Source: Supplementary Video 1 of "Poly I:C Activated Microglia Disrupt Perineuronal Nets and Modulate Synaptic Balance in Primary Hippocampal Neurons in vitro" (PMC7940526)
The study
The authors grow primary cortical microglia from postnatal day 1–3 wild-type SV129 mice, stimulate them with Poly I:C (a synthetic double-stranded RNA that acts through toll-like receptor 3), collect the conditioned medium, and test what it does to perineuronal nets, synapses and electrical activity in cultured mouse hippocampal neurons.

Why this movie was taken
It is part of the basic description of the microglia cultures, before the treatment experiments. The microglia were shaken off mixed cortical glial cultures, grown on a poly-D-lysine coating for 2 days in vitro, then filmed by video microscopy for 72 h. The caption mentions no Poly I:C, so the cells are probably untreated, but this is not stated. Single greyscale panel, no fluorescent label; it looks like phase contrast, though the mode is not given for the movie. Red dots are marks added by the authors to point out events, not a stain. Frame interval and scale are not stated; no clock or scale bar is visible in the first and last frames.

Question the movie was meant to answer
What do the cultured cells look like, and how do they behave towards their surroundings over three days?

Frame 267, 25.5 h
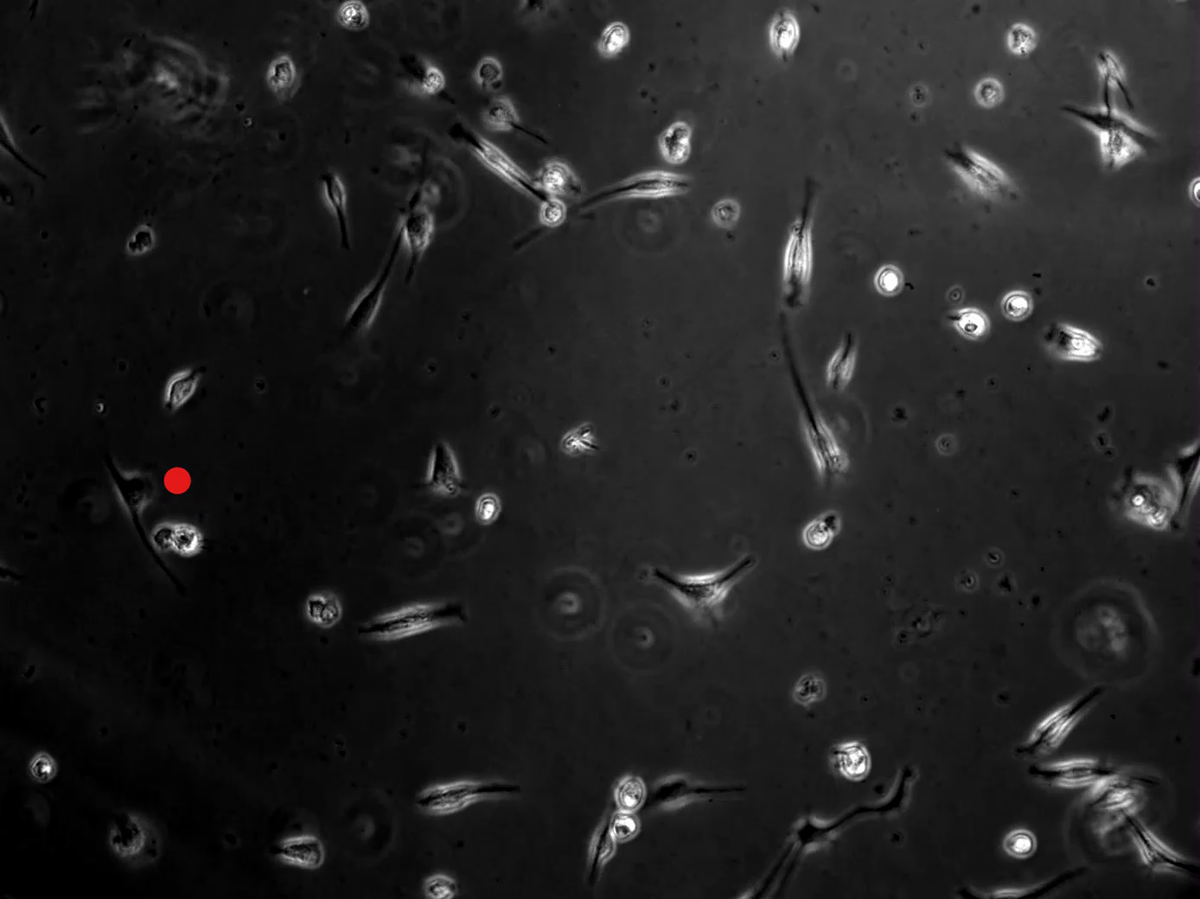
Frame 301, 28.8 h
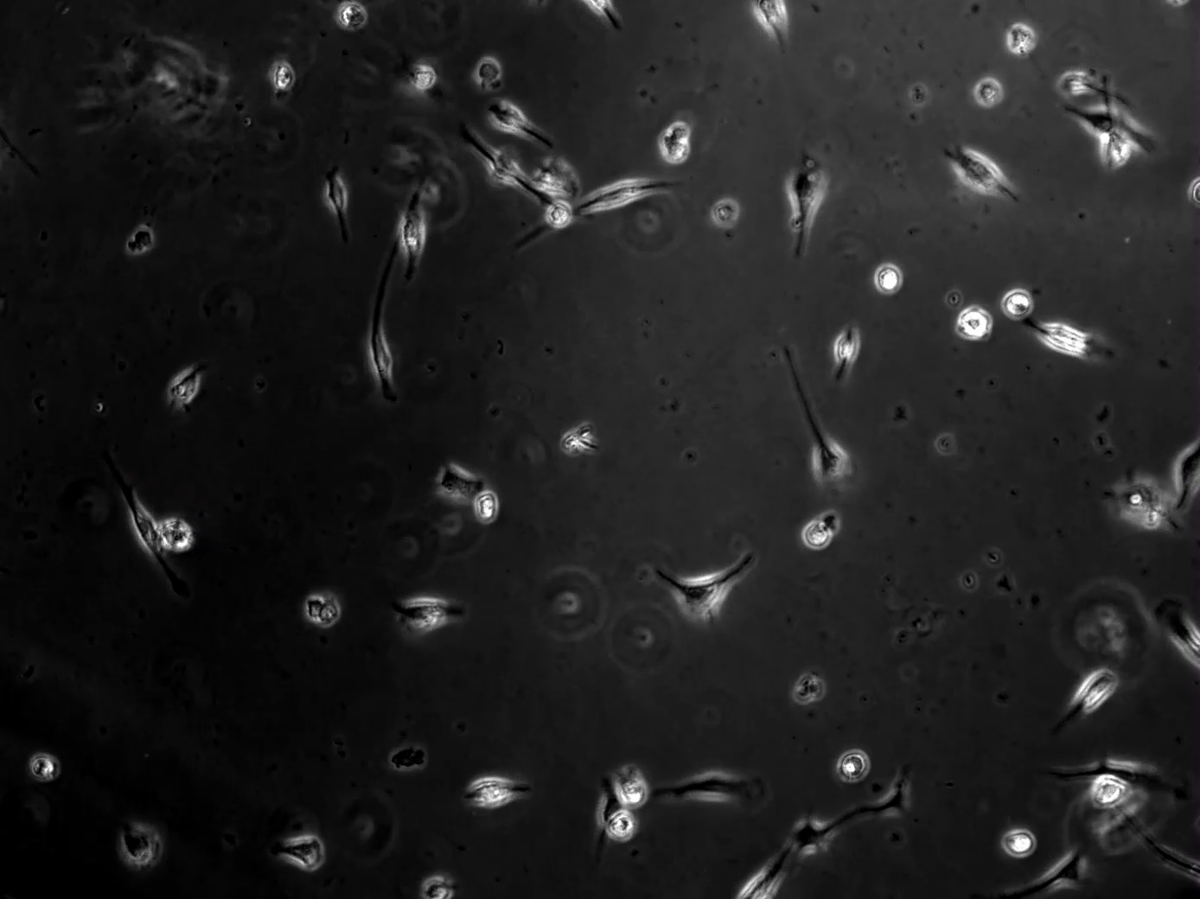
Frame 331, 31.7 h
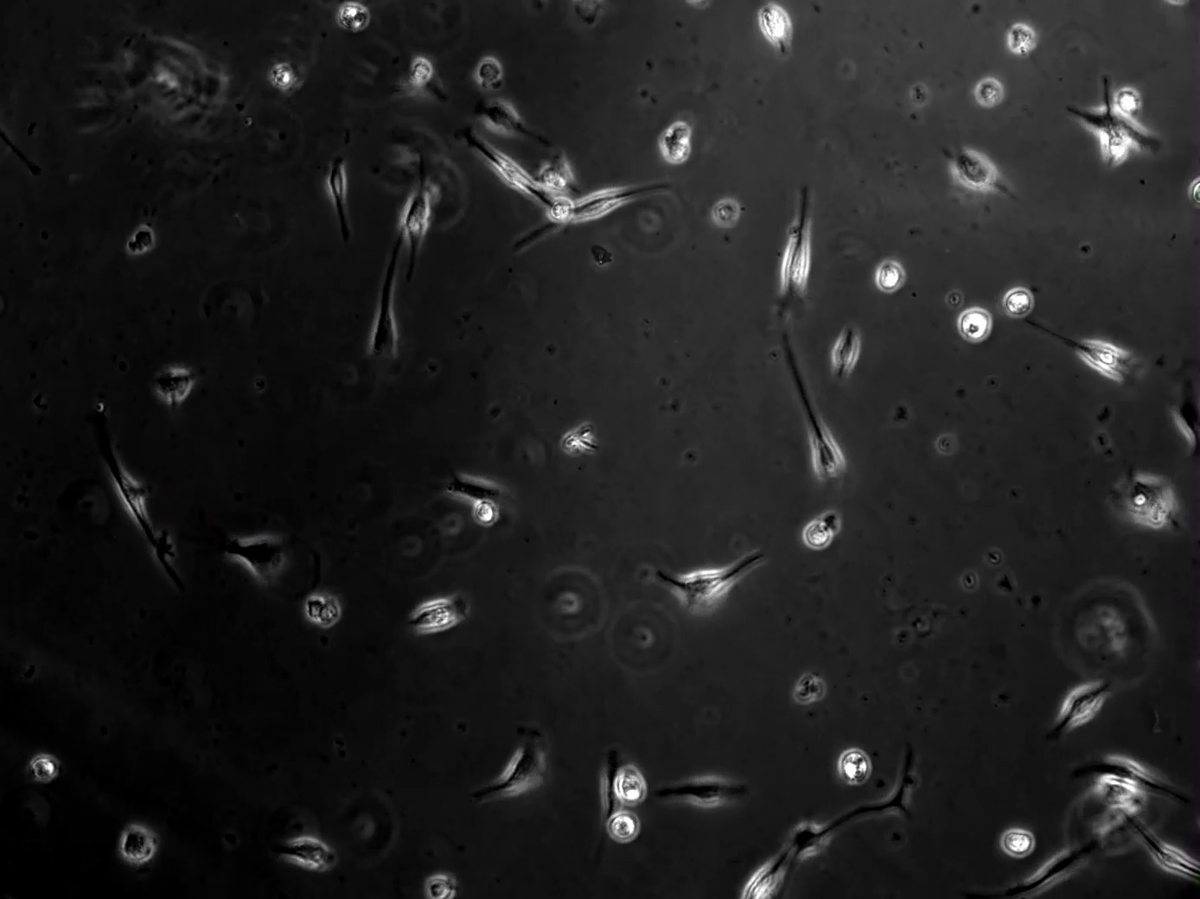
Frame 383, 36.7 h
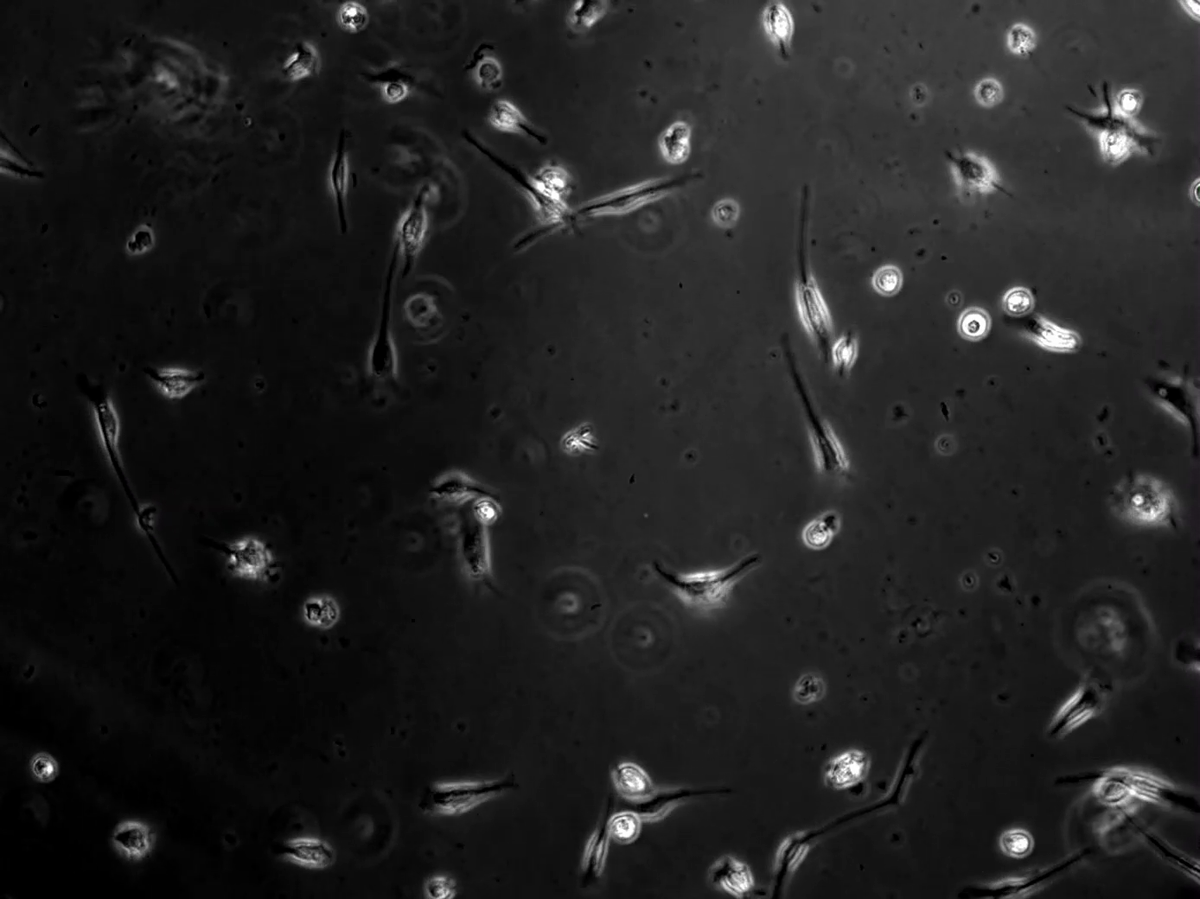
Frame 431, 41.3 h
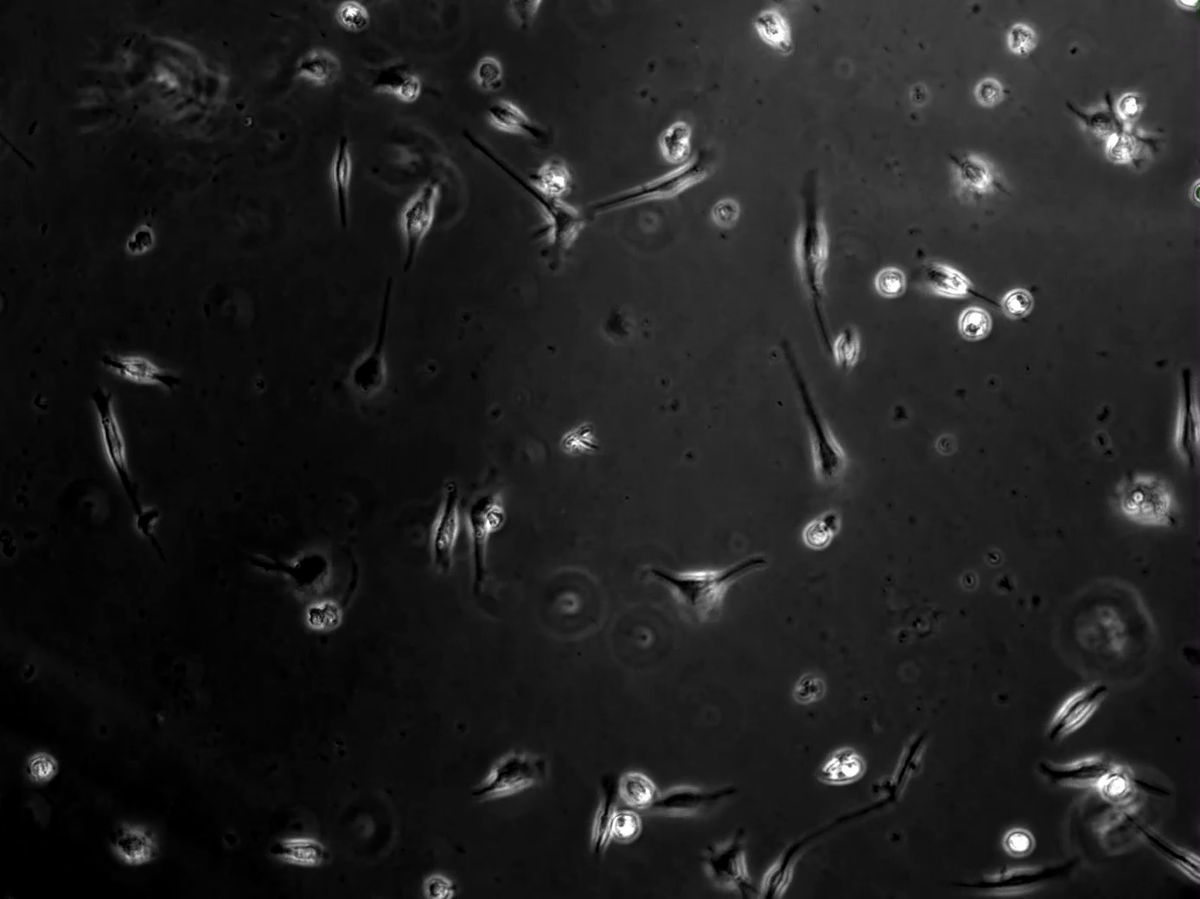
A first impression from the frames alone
After its presumed meal, a long-distance traveller shuttles in one corridor and ends beside its meal site. Seen: before about 25 h the tracked microglia crosses much of the field, despite one reversal near 12 h. Afterwards it runs back and forth between the left-hand spindle, the same granular round cell and the centre, and at 72.0 h it lies against the spindle where it probably ate. The first presumed phagocyte also stays beside its meal to the end. Inference: uptake may switch a microglia from exploration to local residence, through metabolic load, cargo signalling, or a track it laid down itself. Neighbours that confine the cell are a simpler explanation. The cell lay beside a granular microglia at 20.5-22.6 h, so the before/after comparison also assumes the two were not confused.

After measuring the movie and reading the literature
One microglia shuttles after eating; cause unproven
One cultured microglia that had crossed much of the field rested about four to five hours after apparently swallowing a round body and then shuttled in one strip for two days, but only 1 of 3 apparent eaters in this single movie changed that way, one did the opposite, and cells with no seen meal shuttle too.

The test this claim needs, many cells fed labelled bodies at known times beside unfed ones, cannot be run on one movie. What can be counted here does not favour it: of 3 apparent eaters, 1 changed from roaming to local shuttling, 1 stayed local but was seen for only about five hours beforehand, and 1 left.

The behaviour itself is real. The cell runs down the right of the field, reverses once, and crosses to the left, where a small ringed body beside a spindle-shaped cell vanishes into it. It was not confused with the granular neighbour on the way: every distinct image shows the long-tailed cell going on. Before the meal its span is 616 px; in the 47 hours after it is 327 px with a net shift of 21 px. It rests for four to five hours, then moves in back-and-forth runs. It ends 46 px from the meal site, but after leaving it comes back only at about 70 h. Turns per hour hardly differ, 2 in 25 h and 5 in 47 h.

Does eating cause this? The clearest counterexample is unmarked by the authors. A cell that had kept within roughly 100-150 px covers a smaller ringed body at about 39 h; the body is then gone and the cell ends 278 px away. Its run had begun two hours earlier, so the meal neither started nor stopped it, though it slowed briefly. Two inspected cells with no seen meal also shuttle, over shorter distances. Reeling the body back along an attached tail happens before as well as after the meal.

Some results go against my reading. A random walker with 2.7-hour persistence stays this local in 2.6% of runs, and returns this close to its start in under 1% at any persistence tried, so something does hold the cell. The other cells' median speed does not fall. Automatic tracking favours slow cells and so overstates how local neighbours are. Walls of neighbours, tail anchorage, a self-laid trail or the meal itself all remain untested as the cause.

The rest fits a known event: zebrafish macrophages slow after uptake and recover within four hours. Epithelial cells shuttle on their own footprints without eating. The source paper reports phagocytosis in this movie; the passages read and the two figures opened show no later behaviour. What is left as new is a single 72-hour example without a shown cause.

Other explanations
1. Lasting meal-induced switch to residence: about 10%. For: timing, size of change, 1 of 3 eaters. Against: the third eater leaves; the first has only about 5 h of earlier record; running resumes at about 31 h. The third body was smaller, so a size threshold is open.
2. Short digestion rest only (26-30 h): about 60%, part of the best explanation. 1 clear case, 1 weak dip (third eater). Wedging against the spindle could give the same rest.
3. Self-laid trail: about 20% as contributor. For: it mostly re-runs its incoming strip. Against: it left its own track before the meal; no trail was visualised. Untested.
4. Neighbours or spindle at both ends as walls: the most likely confining cause, but untested.
5. Identity swap: under 3%.
6. Drift or global slowing: under 5%.
7. Body displaced rather than eaten: about 10%; authors mark it as phagocytosis. The third uptake is my own reading, unmarked and unlabelled, about 80% likely.

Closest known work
Nearest, PMC4819607 (opened in passages): zebrafish macrophages of the brain vacuolate after uptake, slow transiently, and move again on reverting within 4 h; lysosomal overload makes them immobile. Same: rest then recovery. Differs: in vivo; lasting shuttling after one meal is not described in the passages read.
PMC7428013 (opened in passages): excess apoptotic cells slow fly macrophages, with little link between vacuoles and speed. Population result, 60-min movies.
PMC8257581 (opened in passages): MDCK cells on lines shuttle over their own footprints. Same sawtooth without a meal; different cell and substrate.
PMC12782555 (opened in passages): reactive myeloid cells in slices move along processes, pause on neurons, and some oscillate between somas. Different tissue and time scale.
Left as new: only a single-cell, 72-h example of shuttling after an apparent meal, with no shown cause. PMC4912690, PMC7612538 and PMC9674339 were seen only in search lists, not opened.

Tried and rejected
Identity swap: rejected. Drift and field-wide slowing: rejected. Meal then residence as a rule: fails in 1 of 3 eaters. 'Stays by its meal' for the traveller: rejected until about 70 h. My own earlier statement that the traveller stayed the widest roamer of all: withdrawn, since the third eater spans 422 vs 324 px at 25-54 h. Using track 83 throughout and track 7 as a shuttling example: dropped; 83 swaps cells at 45-48 h and 7 was not inspected. Simple random walk: not ruled out on span at 1-h persistence, disfavoured at 2.7 h or more and on net shift. Traveller and third eater were tracked by hand, error roughly 10 px (estimated).

